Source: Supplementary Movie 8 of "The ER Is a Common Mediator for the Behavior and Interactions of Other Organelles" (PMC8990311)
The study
The authors use confocal time-lapse imaging of intact Arabidopsis seedlings carrying several fluorescent markers to follow how plastids, mitochondria, peroxisomes and the endoplasmic reticulum are placed relative to each other, in normal growth and under stress.

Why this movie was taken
It belongs to the hypoxia experiments, in which seedlings are kept in water under a glass coverslip for about 45 min. Yellow is YFP targeted to the mitochondrial matrix; green is GFP targeted to the peroxisome matrix; red is SFR2-mRFP on the plastid outer envelope membrane, including any thin plastid extensions; blue is chlorophyll autofluorescence (false colour). The endoplasmic reticulum is not labelled. The line is probably the triple transgenic SFR2mRFP-GPeroxi-YMito; the caption does not state line or cell type. Single panel, captured over 225 s; 75 frames, so about 3 s apart if evenly spaced (the general methods give 1.935 s per frame). Scale bar 10 µm.

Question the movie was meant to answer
How do the shape, movement and relative positions of mitochondria, peroxisomes and plastids behave under hypoxia?

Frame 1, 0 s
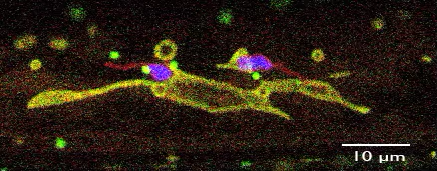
This living Arabidopsis cell, probably epidermal given its small, sparse plastids, is under low oxygen, and its mitochondria have taken on a strongly expanded form. In well-aerated plant cells, mitochondria are usually separate bodies about a micrometre long that stream along actin and repeatedly fuse and divide. Here matrix YFP fills a branched, partly flattened network about 50 µm long, with tapering arms and wide, dimmer areas between brighter margins. It may be one fused mitochondrion or several pressed together; continuous signal alone cannot decide. Nearby mitochondria are round or ring-shaped, the rings perhaps being curled or cup-shaped mitochondria seen in section.

Two chlorophyll-containing plastids lie along the network, each extending a thin stromule, an envelope tubule marked by SFR2-mRFP, for roughly 5–6 µm. Peroxisomes remain compact spheres, with two against one plastid and another between the second plastid and the network. In photosynthetic cells, these three organelles share photorespiratory metabolism, but closeness here does not prove exchange or tethering.

Hypoxia limits respiration and ATP supply, which could slow actomyosin-driven movement and shift the balance from mitochondrial division toward fusion. The movie will test whether this arrangement holds, moves or remodels; the unlabelled ER may shape it.

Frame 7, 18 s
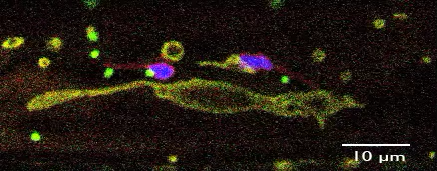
The giant mitochondrion is being actively remodelled, so hypoxia has not frozen it. From 9 s a small process grows from its upper branch into the fork near the far end. By 15 s this process has met or overlapped the lower arm, leaving a hole that is much smaller by 18 s, while a short spur emerges nearby. Self-fusion or flattened lobes sliding together could both do this; without matrix mixing they look alike. The opposite arm barely changes, so the forces are local, perhaps actomyosin pulling or ER movement.

The broad middle also draws away from the first plastid, so that contact was temporary. The peroxisome once between them rounds the plastid and travels beside its stromule, about 9 µm in 12 s. Such directed movement suggests motor transport still has enough ATP, with the stromule perhaps sharing its track, while another peroxisome stays at the stromule base. Beside the second plastid, a mitochondrion lengthens its thin tail by roughly 3 µm.

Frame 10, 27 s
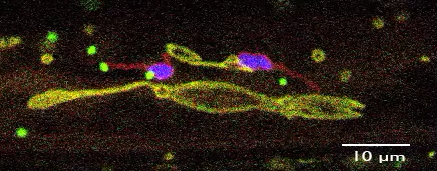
Mitochondria here make new contacts as well as reshaping. Beside the first plastid, the ring-shaped mitochondrion stretches toward the second plastid's tailed mitochondrion while that tail creeps nearer, and by 24 s the tail's tip meets the ring's lower side, still touching at 27 s. The ring keeps its enclosed hole and elongates without opening, so the continuous matrix YFP may mean only close docking or overlap. Fusion would fit the idea that hypoxia shifts the balance that way, but it is not shown. The first plastid's short SFR2-mRFP protrusion reaches toward the ring's near end, so the touching pair now almost bridges the two plastids.

The giant mitochondrion's far end also reorganises: between 21 and 24 s its sideways spur is drawn in or swung toward the tip, leaving a spindle with bright margins and a forked end, while the opposite arm holds still.

One peroxisome already in transit passes a mitochondrion without stopping and travels about 6 µm, slowing as it nears others. Another shifts only about 1 µm at the first plastid's stromule tip, so transport is locally controlled, perhaps by tracks or tethers.

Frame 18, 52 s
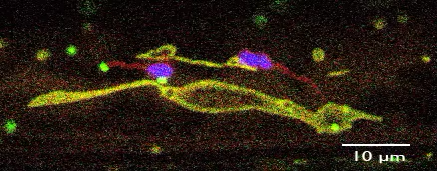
The giant mitochondrion is being pulled and reshaped at its far end. A thin tubule is already emerging from its fork at 30 s, before any peroxisome arrives, then grows by several micrometres until about 40 s and partly retracts. The spindle behind it bends into a loop with a side spur. A peroxisome crosses about 5 µm between 30 and 36 s to reach this region, then moves only about 3.5 µm over the next 16 s, keeping pace with the deforming lobe. Probably the two are tethered or carried by the same actin or ER; overlap in depth remains possible.

The ring mitochondrion rounds up again by 33 s with its neighbour's blunt tail tip just beneath it, which points to contact and not yet to end-to-end fusion. It then shifts onto the first plastid and, with reversals, sends a pointed process along its stromule, while the tail stays attached under this pulling. Firm adhesion or later fusion would both fit; in hypoxic Arabidopsis seedlings, expanded mitochondria do fuse, after very variable times (PMC4585081).

Control stays local: the stromule-tip peroxisome hardly moves, while the other peroxisome of the first plastid slides roughly 2 µm around it into the space between plastid and giant mitochondrion, so this contact can re-form with a different peroxisome.

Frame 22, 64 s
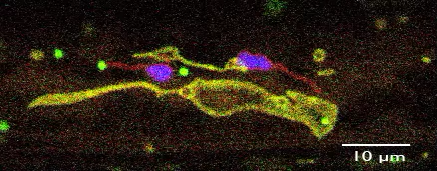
The giant mitochondrion takes back its far tubule and spreads into a broad lobe, so these extensions are reversible. The tip withdraws about 6 µm in 12 s, fastest from 55 to 61 s, and the lobe becomes blunt as a pointed process grows back along the main body by roughly 3 µm. Loss of a pulling attachment would let the tubule collapse, while a new pull, perhaps by actin or ER, could raise the opposite process. The lobe's peroxisome moves under 2 µm with it and does not follow the tip, so it probably associates with the lobe itself.

Near the first plastid, the broad middle shifts away and draws its junction with the long arm into a thin neck. Matrix signal still crosses it, so this is stretching, not demonstrated division. The peroxisome wedged there leaves by 55 s, travels about 3.5 µm, then stalls beside the plastid: another brief contact. The link between the two smaller mitochondria persists, and the second plastid's stromule barely moves as the lobe edges closer to its tip.

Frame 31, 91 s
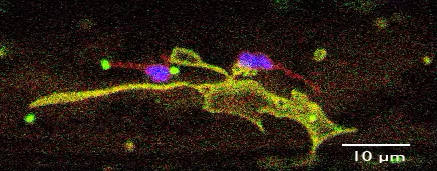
The giant mitochondrion is being drawn out along several paths at once, and its contacts with other mitochondria multiply. Its blunt far lobe tapers between 67 and 73 s into a tail that lengthens to about 79 s. A corner then sharpens and grows by 91 s into a second spike of roughly 3 µm, while another spur appears on the broad middle after 85 s. Forces in diverging directions suggest separate actin or ER attachments. The lobe's peroxisome shifts only about 2 µm and enters neither branch, supporting association with the lobe.

The thin neck straightens and thickens without dividing. The loop mitochondrion retracts its process from the first plastid, and its link meets the giant's upper margin by about 73–79 s and stays there; fusion or docking is possible.

A small mitochondrion travels about 10 µm, crossing the second plastid's stromule, and by 91 s merges optically with the mitochondria there. The first plastid's peroxisome returns to its surface by 73 s and remains, again showing reversible contact.

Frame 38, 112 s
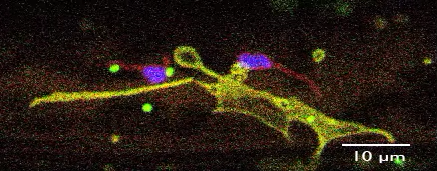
The giant mitochondrion is under tension along its length. Its far spike lengthens by about 7 µm up to 109 s, although it springs back about 2.5 µm at 100 s and regains that length by 103 s, and then hooks sideways, as if its pulling site had let go, re-engaged and changed direction. The lobe loses its shoulder as the spike grows, so existing membrane and matrix probably flow into it. The lobe's peroxisome stays within about 1 µm, strengthening the case that it associates with the lobe. Meanwhile the long arm straightens with its outer end fixed, and its neck thins again at a sharp kink. Signal still crosses the neck, so division is not shown. The loop and the mitochondria by the second plastid now join the giant's upper margin broadly; fusion remains unproven.

A peroxisome below the long arm creeps about 2 µm by 97 s, then runs about 15 µm by 112 s, near 1 µm/s overall. Rapid, directed transport, probably myosin-driven, therefore persists. The stromule-tip peroxisome slips about 1 µm toward the plastid and stays alongside the bending stromule.

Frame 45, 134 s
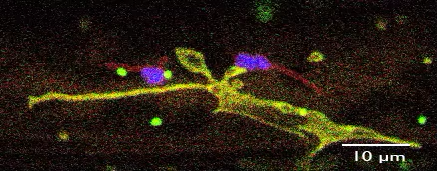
The giant mitochondrion is pulled out again, after a brief release, toward its far end. Its hooked spike withdraws about 2 µm by 119 s, then straightens and advances about 6 µm by 134 s, fastest between 122 and 128 s. This fits a puller letting go and re-engaging, perhaps myosin on actin or moving ER. The kink at the long arm's neck disappears by about 119–122 s and the neck thickens, so that thinning did not lead to division. The lower strand straightens against the lobe, closing the fork by fusion or overlap. The loop is drawn to a point by 128 s, while the link to the second plastid's mitochondrion narrows, exposing a small curl.

The lobe's peroxisome slides about 2 µm along the margin opposite to the growing spike, so it stays associated but is not fixed to one site. The fast peroxisome now stalls and reverses, while a small mitochondrion below accelerates to nearly 1 µm/s away from the spike: transport remains locally controlled, not bulk drift.

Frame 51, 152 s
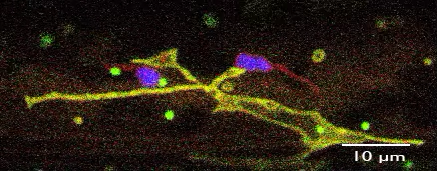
The loop mitochondrion is being drawn onto the first plastid. Its blunt end sharpens into a corner from 137 s and meets the plastid's short SFR2-mRFP protrusion by about 140–143 s. The corner then grows roughly 5 µm over the plastid and along its stromule by 152 s. Because the loop flattens and its hole shrinks, its own membrane probably supplies the process. Actin or ER shared with the stromule could guide it, but direct tethering is also possible. The loop's neck thins without a demonstrated break.

The first plastid, its two peroxisomes and the long arm shift together by nearly 1 µm while the second plastid stays put, suggesting mechanical coupling or a common support. The giant's far spike holds its length, and the lobe's peroxisome crosses from the margin into the lobe without leaving it.

Transport remains vigorous: a peroxisome above the network covers about 24 µm from 140 to 152 s, near 2 µm/s, while its neighbour lags. The small mitochondrion below reverses after about 140 s. Hypoxia has therefore not abolished motility; speed depends on local tracks or attachments.

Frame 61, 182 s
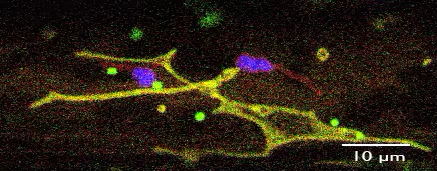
The giant mitochondrion is being stretched in opposite directions, which fits several separate pulling sites better than one cytoplasmic current. After about 161 s its lobe corner travels roughly 5 µm back toward the broad middle. The thin lower branch, now clearly continuous with that corner, moves with it, so the branch is probably the pulled element. The far spike shortens first, then re-extends about 5 µm by 182 s.

Where the giant's neck meets the long arm, a narrow slit briefly parts two strands at about 173–176 s, one running from the arm to the second plastid's mitochondrion and one into the giant. It closes again by 182 s, so part of this apparently single body may be neighbours lying side by side.

The lobe's peroxisome slides about 6–7 µm toward the spike base while the corner goes the other way. The earlier reading that it associates with the lobe itself was therefore too strict: it stays along the mitochondrion without a fixed site. A second peroxisome runs about 5 µm to the lobe's upper margin by 161 s and stalls there.

The loop's hole closes by about 167 s as its process lengthens 8 µm and passes the neighbouring stromule's tip. Flattening probably feeds this growth, and the stromule cannot be its only guide.

A small mitochondrion below runs about 9 µm in 9 s, then stops by 173 s.

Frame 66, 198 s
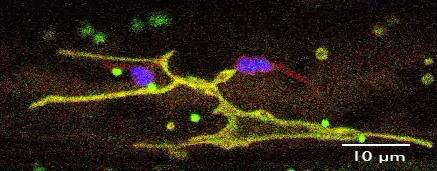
The lower branch keeps hauling the giant mitochondrion's lobe corner toward the broad middle. The corner shifts about 6 µm, mostly between 185 and 195 s, and broadens into a flattened foot as matrix-filled membrane spreads into the branch base. The branch tip advances only about 3 µm, so the foot gains on it. The upper margin loses its shoulder and straightens while the far spike retreats over 1 µm by 189 s, then recovers: local pulls are probably transmitted as tension through one compliant body.

The loop's link zips along the long arm, carrying their junction about 3 µm toward the first plastid and leaving one thick segment behind. A sliding three-way junction fits continuous membranes, but adhering neighbours would zip in the same way, and the slit that opened here shortly before favours adhesion at least as much as fusion. The loop's process extends another 2–3 µm.

The spike-base peroxisome fluctuates by about 1 µm and the second creeps 1–1.5 µm along the margin, while the plastids hold their places, so organelle association persists through this remodelling.

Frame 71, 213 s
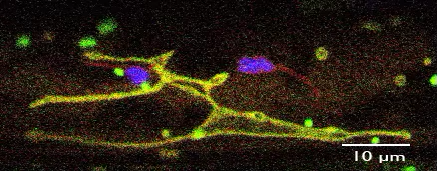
The lower branch now breaks into a run, drawing the giant mitochondrion out as its foot empties. After 201 s the tip advances at over 1 µm/s, about 16 µm in all, parallel to the long arm. The foot collapses into a thin strand by 204 s, so stored membrane and matrix probably supply the growth, pulled by myosin or moving ER. The far spike shortens about 3 µm and the loop's process about 4 µm.

The loop's zipped segment splits lengthwise from about 204 s and gapes by 213 s, its strands meeting at both ends. Adhering neighbours explain the middle stretch better than complete fusion, although the ends could still be joined. The mitochondrion beside the second plastid also separates from that plastid by 207 s.

A free peroxisome reaches the branch base by 207 s and stays while the branch lengthens past it, so it is not carried with the tip. The spike-base peroxisome runs about 6 µm outward, then returns over 4 µm, showing reversible transport beside the spike.

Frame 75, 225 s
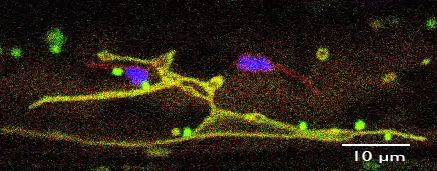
The giant mitochondrion is now being drawn out at both ends. Its lower branch slows from a run to about 0.3 µm/s, thinning as it advances about 4 µm and leaves the field, while the far spike lengthens over 2 µm the opposite way, mostly between 216 and 219 s. Separate motor or ER attachments fit this better than one current. The long arm's outer end stays fixed.

The branch-base peroxisome follows about 2 µm until 219 s, then stops as a small mitochondrion closes on it. Another peroxisome travels about 12 µm in 9 s, then stalls by the spike; the spike-base peroxisome later runs over 3 µm outward. Arrival and departure at one site suggest a shared track.

The first plastid's stromule lengthens about 2 µm and retracts by 222 s, before the loop's process withdraws about 2 µm, so neighbouring extensions move independently. Under hypoxia, mitochondria here stay expanded but mobile, and peroxisome contacts remain mostly reversible; the first plastid's two peroxisomes hold.

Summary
In this hypoxic Arabidopsis cell, a giant mitochondrion, or several closely pressed together, is reshaped by local forces while plastids and peroxisomes move largely independently. At 0 s its matrix YFP fills a branched, flattened body about 50 µm long. Its far lobe extends and retracts tubules (30–64 s), then draws out a long spike (91–134 s) that recoils and re-extends on the way. From about 161 s the lower branch hauls the lobe corner back, and after 201 s it runs out over 1 µm/s, emptying the broad foot into a thin strand that leaves the field by 225 s. The long arm's outer end stays fixed, so the body is probably anchored there and pulled elsewhere by actomyosin or moving ER. A ring mitochondrion docks with a neighbour while still closed (24–33 s), flattens from about 137 s until its hole is gone by 167 s, zips along the arm and partly unzips (182–213 s). Peroxisomes alternate between stalls and runs near 1–2 µm/s. The first plastid drifts about 3–4 µm; the second and its stromule hardly move.

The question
The movie answers partly. Under hypoxia, one mitochondrial body is hugely expanded yet constantly remodelled (0, 112, 182 and 225 s), while small round or ring-shaped mitochondria persist nearby. Peroxisomes stay compact and mobile; most contacts with mitochondria are temporary or sliding, although two stay close to the first plastid late on (182, 225 s). Plastids keep compact bodies and thin stromules, and mitochondria can approach and leave them: the second plastid loses its mitochondrion by 207 s. In the study's unstressed hypocotyl cell (Supplementary Movie 1), mitochondria are separate bodies, mostly about 1–2 µm long, but it is a different cell. With no earlier time point or recovery of this cell, the movie alone cannot show that hypoxia caused these states. In other work on Arabidopsis, seedlings under water for 45 min or more formed giants of 10–16 µm by fusion as ER and mitochondria slowed (PMC4585081). A 50 µm body that still moves this fast could therefore include several adhering mitochondria. The movie also cannot prove fusion, tethering or ER guidance, since matrix exchange and ER are not visible.

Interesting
First, flattened lobes seem to store membrane and matrix for tubule growth: the foot collapses as the lower branch runs (201–213 s). I am fairly confident of the timing, less of the mechanism. Light is known to revive ER movement and stretch giant mitochondria (PMC4585081), so the imaging light itself might contribute. ER and actin markers with volumetric imaging, latrunculin B, myosin XI mutants and varied light dose would test the pulling source and conservation of volume.

Second, mitochondria zip together and split lengthwise (a brief slit at 173–176 s, a wide one at 204–213 s), and the stretched neck thins twice without visible division. This could mean reversible adhesion beside true fusion, with division suppressed. Confidence is moderate for the shapes, low for the cause. Photoconverting matrix protein in one arm would test continuity; DRP3 markers and mutants would test division.

Third, one peroxisome stays with the lobe for over two minutes yet slides several micrometres along it. A mobile tether or shared ER pocket is possible; confidence is low, because overlap in depth remains. Fast 3D imaging with an ER marker, or optical-tweezer pulling, could distinguish them.

